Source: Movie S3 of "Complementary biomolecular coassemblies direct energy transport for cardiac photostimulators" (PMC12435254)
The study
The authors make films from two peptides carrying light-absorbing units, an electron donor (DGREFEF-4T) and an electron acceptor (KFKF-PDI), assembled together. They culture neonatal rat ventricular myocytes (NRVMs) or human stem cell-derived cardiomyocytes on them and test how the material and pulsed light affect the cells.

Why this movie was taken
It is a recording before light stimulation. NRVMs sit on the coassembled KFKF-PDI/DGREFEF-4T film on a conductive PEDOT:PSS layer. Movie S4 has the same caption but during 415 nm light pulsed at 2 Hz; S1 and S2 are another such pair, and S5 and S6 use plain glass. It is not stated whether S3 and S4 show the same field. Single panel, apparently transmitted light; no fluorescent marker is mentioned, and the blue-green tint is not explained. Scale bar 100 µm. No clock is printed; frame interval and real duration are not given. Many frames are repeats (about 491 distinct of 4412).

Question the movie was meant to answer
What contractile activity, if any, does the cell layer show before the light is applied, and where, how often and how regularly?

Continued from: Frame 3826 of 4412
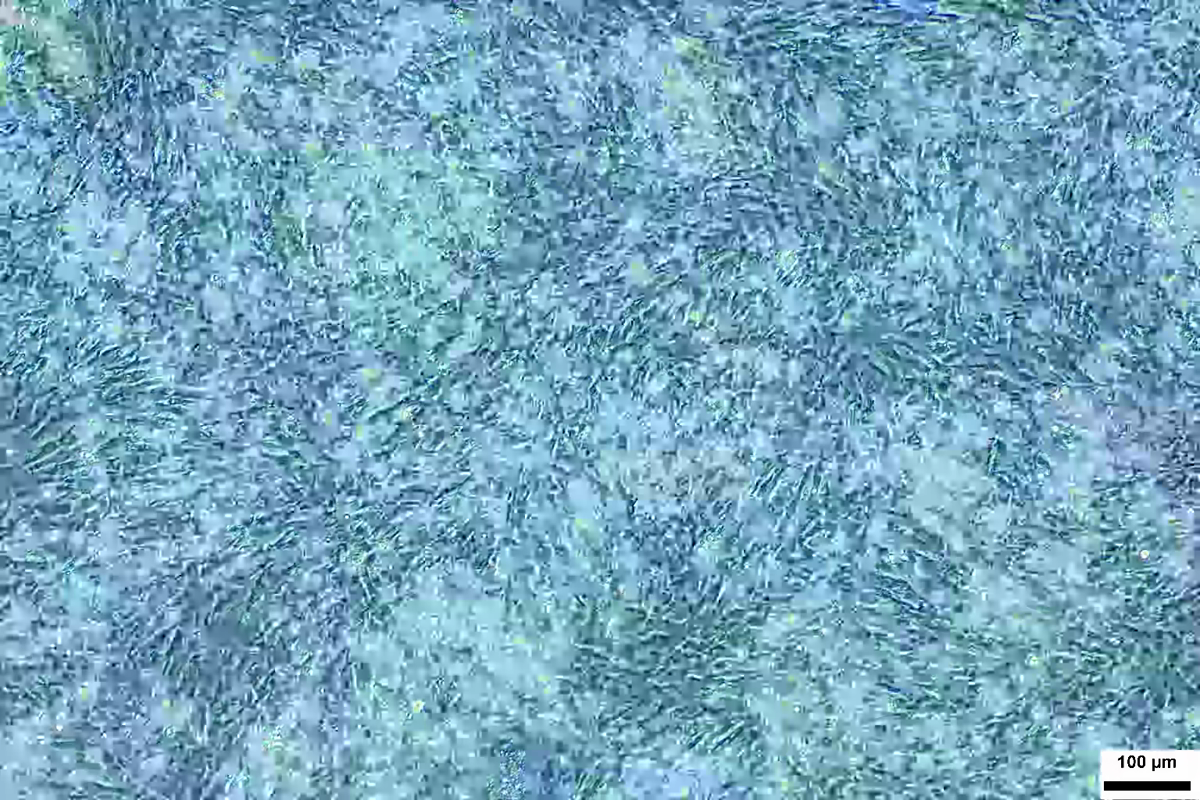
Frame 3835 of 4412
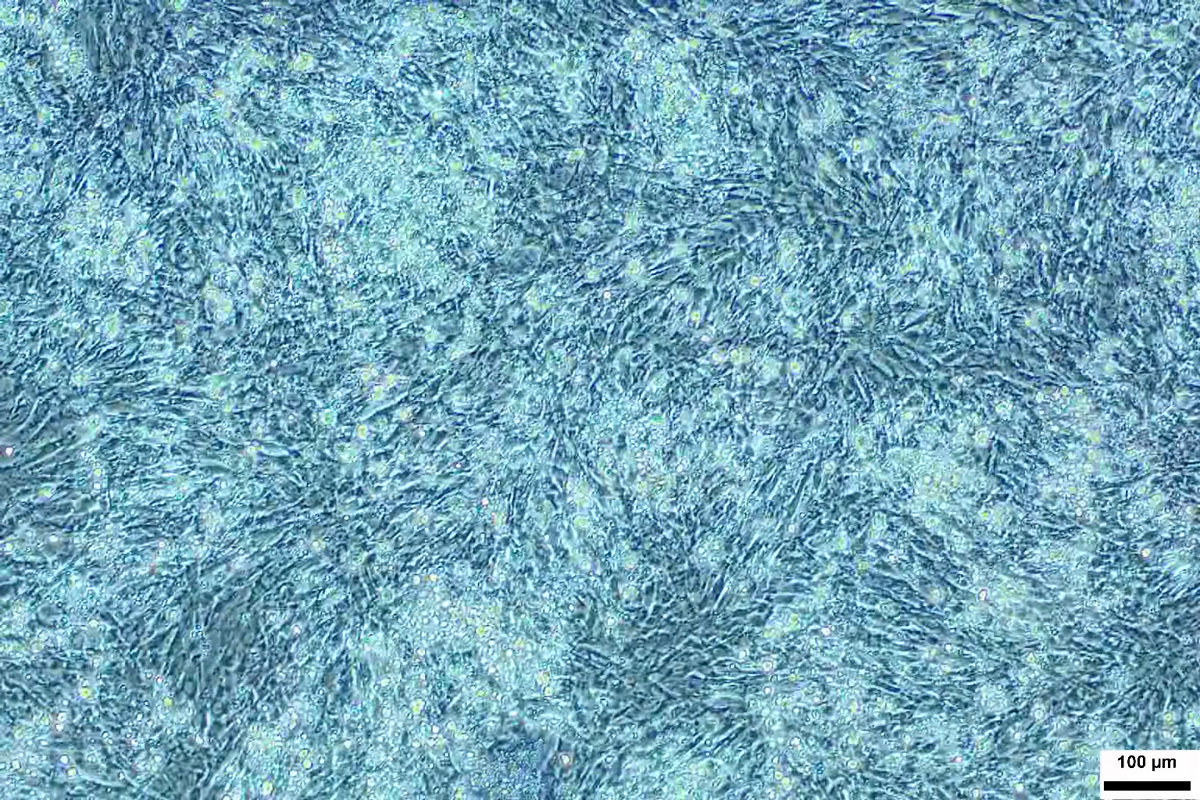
The myocyte sheet relaxes. Within a few frames the displaced regions spring back, and by about frame 3833 less than a tenth of the beat's displacement remains. Recoil on this scale means that sarcomeres let go soon after shortening, as calcium is pumped back into the sarcoplasmic reticulum and extruded, while stretched neighbours and attachments pull the cells to their resting length.

The rounded cells in the pale patches become readable again among the same bands of spindle-shaped cells, so their apparent loss was not detachment or death. The straight-edged tone patches have gone too; they cut across cell bands and belonged to the encoding, not to the contraction.

The quick, nearly complete return shows that this was a twitch and not a contracture. The remnant resembles the small offset left between beats in earlier bouts, which fits raised diastolic calcium or slow elastic recovery. Calcium and voltage are unmeasured, so the reuptake step is known from other myocytes and not seen here.

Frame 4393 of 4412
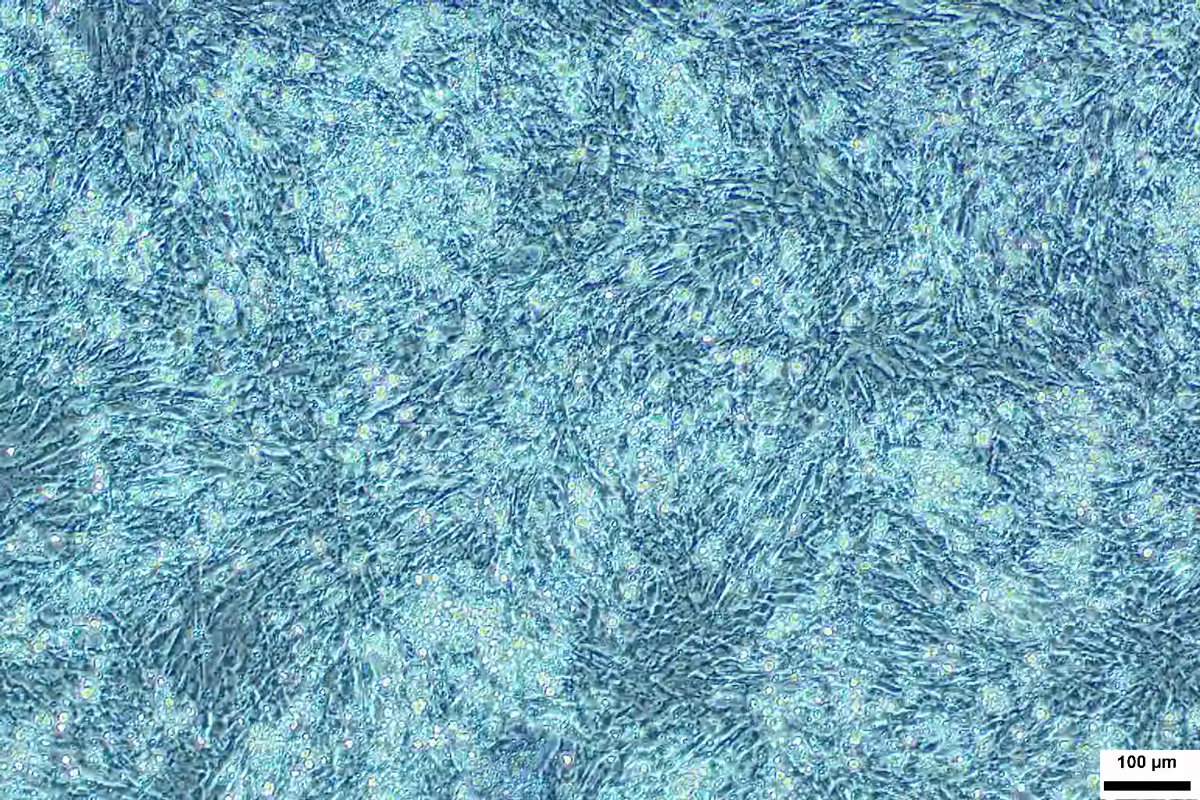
The myocyte sheet continues the bout that began just before this interval, rests, and beats through another. Contractions recur until about frame 3993; after a pause of about 190 frames a second bout runs from roughly 4185 to 4321, with at least six strong beats. By frame 4393 the cells are back in their resting positions, although the sheet as a whole has drifted by about 2 µm.

The baseline is therefore a spontaneously active, intermittent layer. The bouts keep the same spatial pattern from first to last, so the same mechanical unit is switched on and off, and its rests have settled at about 170 to 200 frames. In other murine myocyte cultures intervals between beats also vary widely, with occasional long pauses (PMC9541716). Here an intermittent pacemaker, re-entry that starts and ends, or recovery from overdrive would each fit.

Pulsed light would thus act on myocytes that already excite themselves. To show pacing, Movie S4 would need beats locked to the 2 Hz pulses or a clear change in the bouts and rests, most convincingly if the field is the same and plain glass shows no such response.

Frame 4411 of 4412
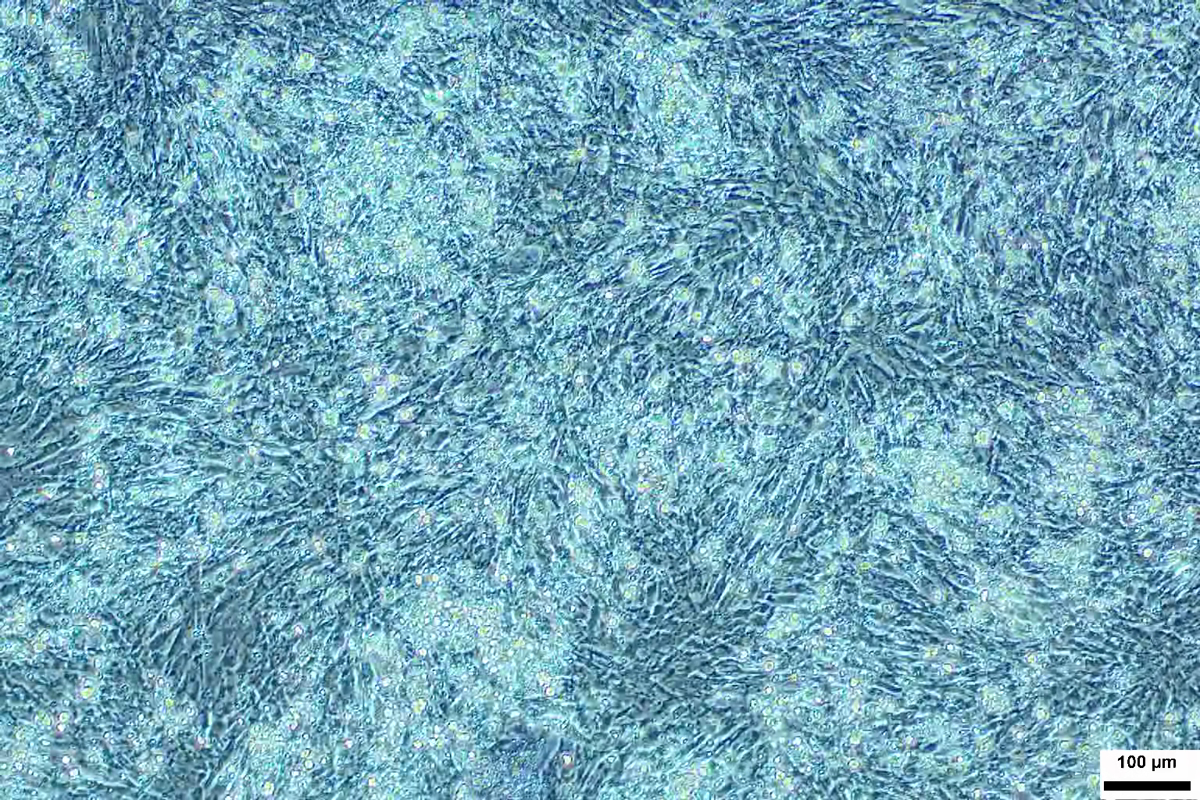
The myocyte sheet rests in these last frames. Cells keep their positions to well within a tenth of a micrometre, about 70 to 90 frames after the last beat of the preceding bout, and the small displacement that lingered after that bout has faded. The slight softening of fine outlines is therefore not shortening: the borders of the pale patch are not drawn inward and the cells around it are not stretched.

This stillness is a pause between bouts, not evidence of a silent layer. Recent rests have lasted about 170 to 200 frames, so the recording ends before the next bout would be expected. During such a pause the pacemaking cells may be recovering their excitability and gradually depolarising, but voltage is not measured.

The baseline is best described as an attached, coupled layer that beats in bouts separated by rests. Recording calcium or voltage at a higher image rate would show where each bout starts, how fast the beats within it really are, and whether the pauses are electrically silent or only lack visible shortening.

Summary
In neonatal rat ventricular myocyte cultures generally, spontaneous depolarisation lets calcium enter, stored calcium is released and sarcomeres shorten; gap junctions can spread that excitation into a coordinated beat. Here, a dense layer of spindle-shaped cells lies on the peptide film in curved, aligned domains, with patches of rounded cells between or above them. No marker identifies which cells are myocytes.

The layer beats spontaneously, but in bouts. A single contraction near frame 81 is followed by ten bouts, from frames 601 to 4321. In a full beat about nine-tenths of the regions move by more than half a micrometre relative to the sheet, typically about 1.2 µm and up to about 5 µm, then return. Every strong beat repeats the same spatial pattern. The degraded picture near frame 3826 coincides with one of these beats and frame 3835 with its relaxation; the straight-edged patches come from encoding. The whole sheet also drifts by about 26 µm over the recording without losing its arrangement.

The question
The movie answers where and when, but not the true beat rate. Before light the whole visible layer contracts together, unevenly in strength and within one distinct image, so no site of origin can be seen. Bouts last about 100 to 210 frames. Rests shorten irregularly from 370–520 frames early on to about 170–200 late. Within bouts strong beats appear every 16 frames or more, irregularly, but with about one distinct image per nine frames this is only a lower limit on the rate. Real time is not printed here; if the time base matches clock-stamped Movie S5, which has almost the same frame count (about 68 ms per frame), the recording lasts about 5 minutes, bouts 7 to 14 seconds and the late rests about 11 to 14 seconds.

Movie S4 shows the same field, and bouts separated by rests continue under 2 Hz light with a similar spacing of onsets (median about 340 frames, as at the end of this movie). Beating in S4 therefore does not by itself show pacing, and locking to the pulses cannot be tested at this image rate. The other film field before light, Movie S1, shows no comparable motion by the same measure, so the activity varies between recordings.

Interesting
First, the bouts and rests (for example frames 1065–1273, then rest to about 1665) need an on–off mechanism. Other rat monolayers show pauses between bursts of faster beats, and bursting can accompany spiral waves that start and end (PMC4452796). An intermittent pacemaker, re-entry or overdrive suppression would all fit; fast voltage mapping would separate a focus from a rotating wave, and changing pump activity would test suppression.

Second, relaxation is incomplete between beats: about a tenth to a fifth of the displacement remains, then fades over about 100 frames after a bout, as after frames 1273 and 3625. Raised diastolic calcium or a viscoelastic layer could cause it. The tail is clear, its cause is a guess; calcium imaging together with displacement would test it.

Third, mobility is uneven (frame 1817 against its neighbouring rest frames): some regions move several micrometres and others hardly at all, and neighbours pull in different directions. Myocyte-rich regions stretching fibroblast-rich or firmly attached ones would explain this. I am confident of the pattern but not of cell identity; troponin and vimentin staining of the same field, overlaid on the displacement map, would test it.

